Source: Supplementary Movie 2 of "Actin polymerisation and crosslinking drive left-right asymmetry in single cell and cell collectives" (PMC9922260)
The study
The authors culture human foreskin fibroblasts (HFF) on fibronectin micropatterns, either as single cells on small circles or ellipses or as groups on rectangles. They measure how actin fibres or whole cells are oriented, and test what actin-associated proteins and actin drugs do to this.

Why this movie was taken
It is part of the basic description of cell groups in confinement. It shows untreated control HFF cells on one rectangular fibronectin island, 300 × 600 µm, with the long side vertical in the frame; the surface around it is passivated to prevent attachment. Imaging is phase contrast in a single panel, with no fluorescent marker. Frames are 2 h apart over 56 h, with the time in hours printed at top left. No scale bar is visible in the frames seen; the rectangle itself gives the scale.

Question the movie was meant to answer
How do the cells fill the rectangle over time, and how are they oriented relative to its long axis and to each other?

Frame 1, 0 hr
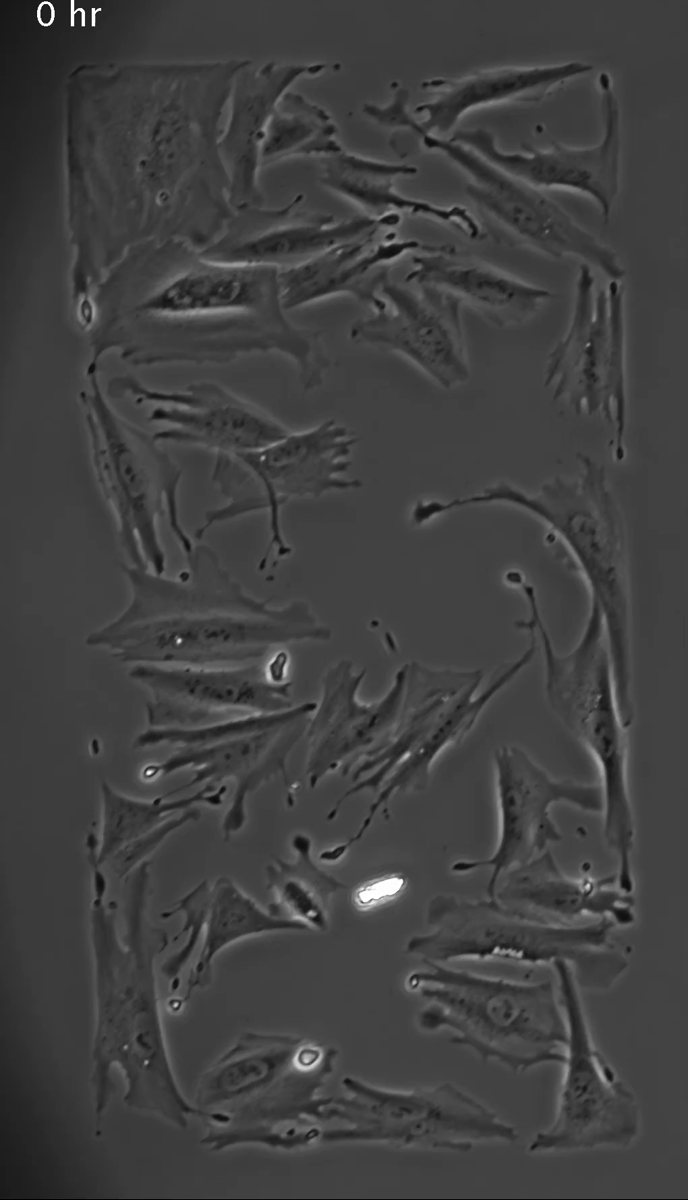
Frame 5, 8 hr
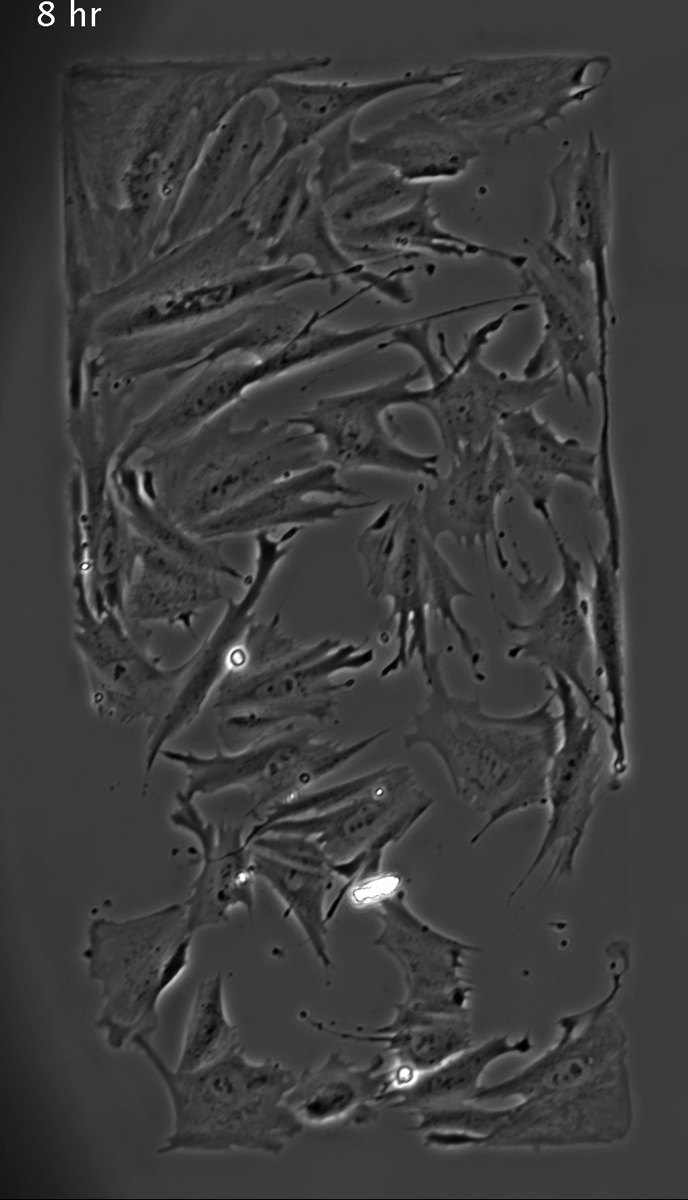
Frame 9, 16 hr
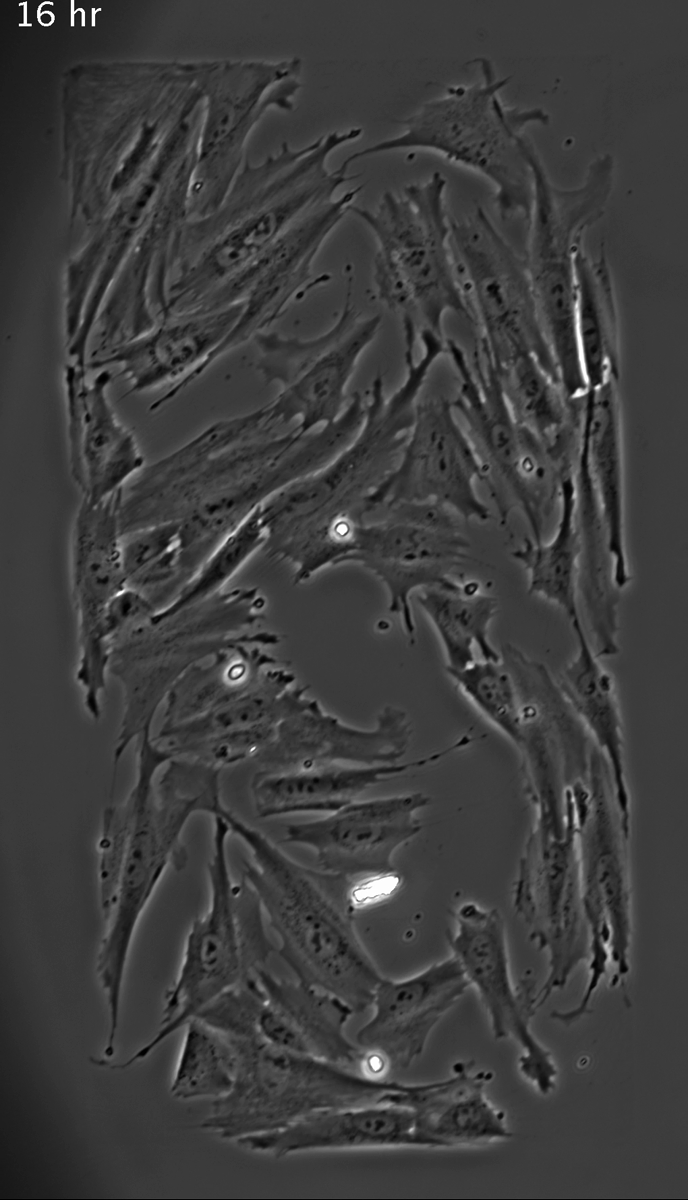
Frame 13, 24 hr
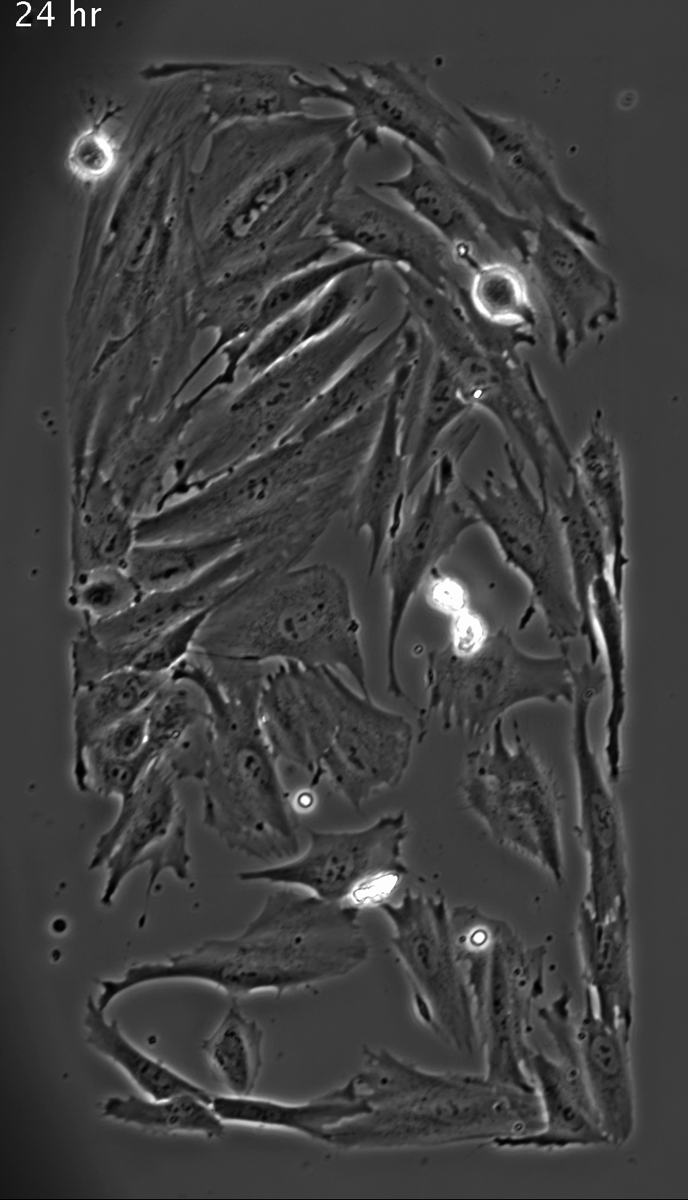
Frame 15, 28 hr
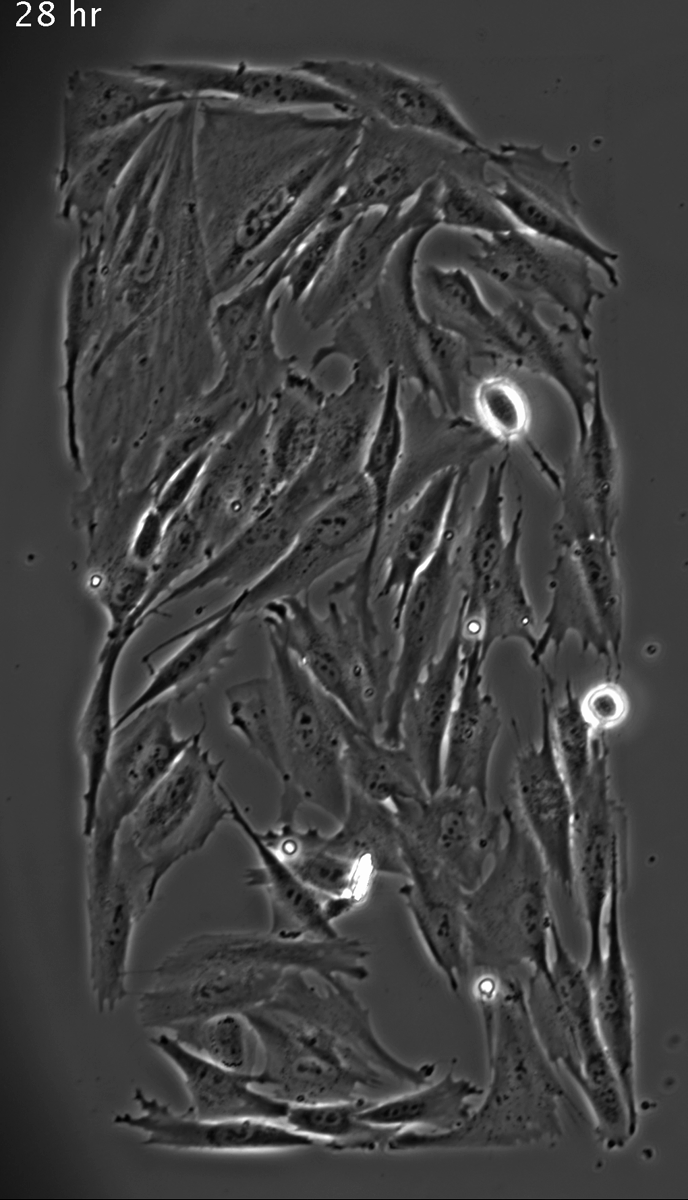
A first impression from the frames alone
The two long borders start with different cell anchoring: end-on or oblique at the left, lengthwise at the right, and the left switches late. Seen: from 0 to about 24 h many cells on the left touch the border with a blunt or fringed end and point inward, first nearly crosswise, then tilted up to the right (clear at 2, 8, 12, 22 and 24 h). A few left-border cells are lengthwise. Over the same time the right border carries mostly thin lengthwise cells. By 28-30 h slender lengthwise cells line the left border too. Known: borders usually align crowded fibroblasts parallel to themselves. Inference: at low density the fibronectin edge may also serve as an end anchor, and crowding then favours parallel anchoring. The first tilted domain grew from the end-anchored side, so unequal anchoring could have supplied the tilt on this island. This qualifies the summary statement that long-border cells lie lengthwise from the start.

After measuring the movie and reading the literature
One long border lines up cells later
On the single rectangle filmed, fibroblasts along the left long edge lay more slanted to the edge than those along the right from about 8 to 26 hours, but most were slanted or lengthwise rather than end-on, the edges were not clearly different at the start, and nothing tested here shows that the edge caused the later tilt.

What cannot be tested comes first: this is one island, no other movie shows a rectangle, and there is no adhesion marker. The cause is therefore inference.

The first reader saw left-border cells end-on or oblique, right-border cells lengthwise, and a late switch at the left. The middle of that story holds. From 8 to 26 h, alignment with the edge is lower at the left in 9 of 10 frames (8 or 9 of 10 with larger bootstrap blocks; 6 or 7 of 10 on the whole border), and all 5 left segments lie below all 5 right ones. Blind scoring finds 24 of 43 left-border cells oblique or end-on, against 6 of 34 at the right, with imperfect blinding and recurring cells.

Three parts are weaker. The borders do not clearly start different: three of the first four frames show no difference, although 4 of 10 left and 1 of 9 right cells score end-on at 2-6 h. End-on cells are a minority at the left, 9 of 43. And the late switch is not clean: the left rises after 26 h while the right dips, then the right is again more parallel in the upper part at 36-46 h.

The proposed mechanism, end-anchoring when sparse and parallel when crowded, runs against the measurements. The left border is fairly parallel (0.49-0.58) at 4-6 h with gaps still present, and least parallel at 20-24 h with 1-3% of the interior free. At 16-26 h the angle rises with depth, from 11° at the edge to about 50° inside. The measure would have shown end-anchoring: it reads 73-75° at the edge where end-on cells are visible, and outlines shift it by at most 2°. A tilted interior domain meeting a border with a thin parallel layer fits better; the interior was already near crosswise at 0-4 h. Large long-lived cells at the upper left remain possible.

The up-right tilt does appear first in the left half and reaches the right from about 26-34 h, but ends as strong or stronger at the right. Sequence on one island is not cause, and chirality alone cannot favour one long side (inference).

The paper plots 48 h means only, and the authors deferred the time course. The nearest opened paper, PMC8478414, reports stable radial alignment of rat fibroblasts at circular borders. What is left is a small caution: border alignment can be lost for hours before it settles.

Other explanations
1. First reader: end-anchoring at low density, parallel when crowded, unequal anchoring supplies the tilt (about 15%). FOR: end-on contacts at 2 and 22 h; end-on share at the left is 4 of 10 at 2-6 h and 5 of 27 at 10-26 h; up-right tilt appears first in the left half and the right half turns positive only from about 26-34 h. AGAINST: left S is 0.49-0.58 at 4-6 h with 13-21% of the interior free, and lowest, 0.18-0.24, at 20-24 h with 1-3% free; the left strip is the more covered one from 10 h on (free 0-0.07, right 0.04-0.14); angle rises with depth; final sin 2θ is 0.5-0.6 in the right columns and 0.13-0.41 in the left (56 h).
2. A few large long-lived spread cells at the upper left (about 15%). FOR: seen for many hours; the whole-border contrast is weaker than the upper one. AGAINST: texture over 30° off is also commoner in the lower left than lower right, 0.22 against 0.12. Not excluded: no cell was tracked.
3. Chirality alone (about 3%). AGAINST: a half turn swaps the two long sides and leaves a chiral bias unchanged (inference).
4. Imaging or edge-fit artefact (about 2%). AGAINST: checks.

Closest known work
Nearest opened: PMC8478414 (passages): rat embryonic fibroblasts on circles become radial at the boundary over 48 h. Same: fibroblasts meeting an adhesive border end-on. Differs: late, stable, all round; here a transient minority on one side.
PMC9922260 (opened, source): boundary interaction proposed for chiral alignment; only 48 h means.
PMC8767198 (opened, passages): models spindle cells as tangential at the boundary, after Duclos 2017; nothing on early departures.
PMC6190404 (opened, passages): C2C12 on stripes tilt to the boundary, nuclei read 12 h after seeding; no comparison of two borders over time.
PMC7017285 (opened, passages): fibroblasts lengthwise along 10 µm lines.
Duclos 2018 and Chen 2012: seen as citations only.
Left as new: the timed side-by-side description of two borders of one island, n = 1.

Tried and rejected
Per-frame edge fits were unstable in slope and replaced by fixed lines from late frames. A different start: not supported by S, though few blind scores lean that way. Outline bias as the source of the parallel layer: rejected, at most 2° shift. Low density as the cause: the order in time is the reverse. Unequal cover: the left strip has more free area at 0 h (0.28, right 0.11) but less from 10 h on. A single clean switch at 28 h: weakened, the gap returns at 36-46 h in the upper part. No cell tracks or edge flow: 2 h steps are too long. Literature searches found no comparison of two borders.

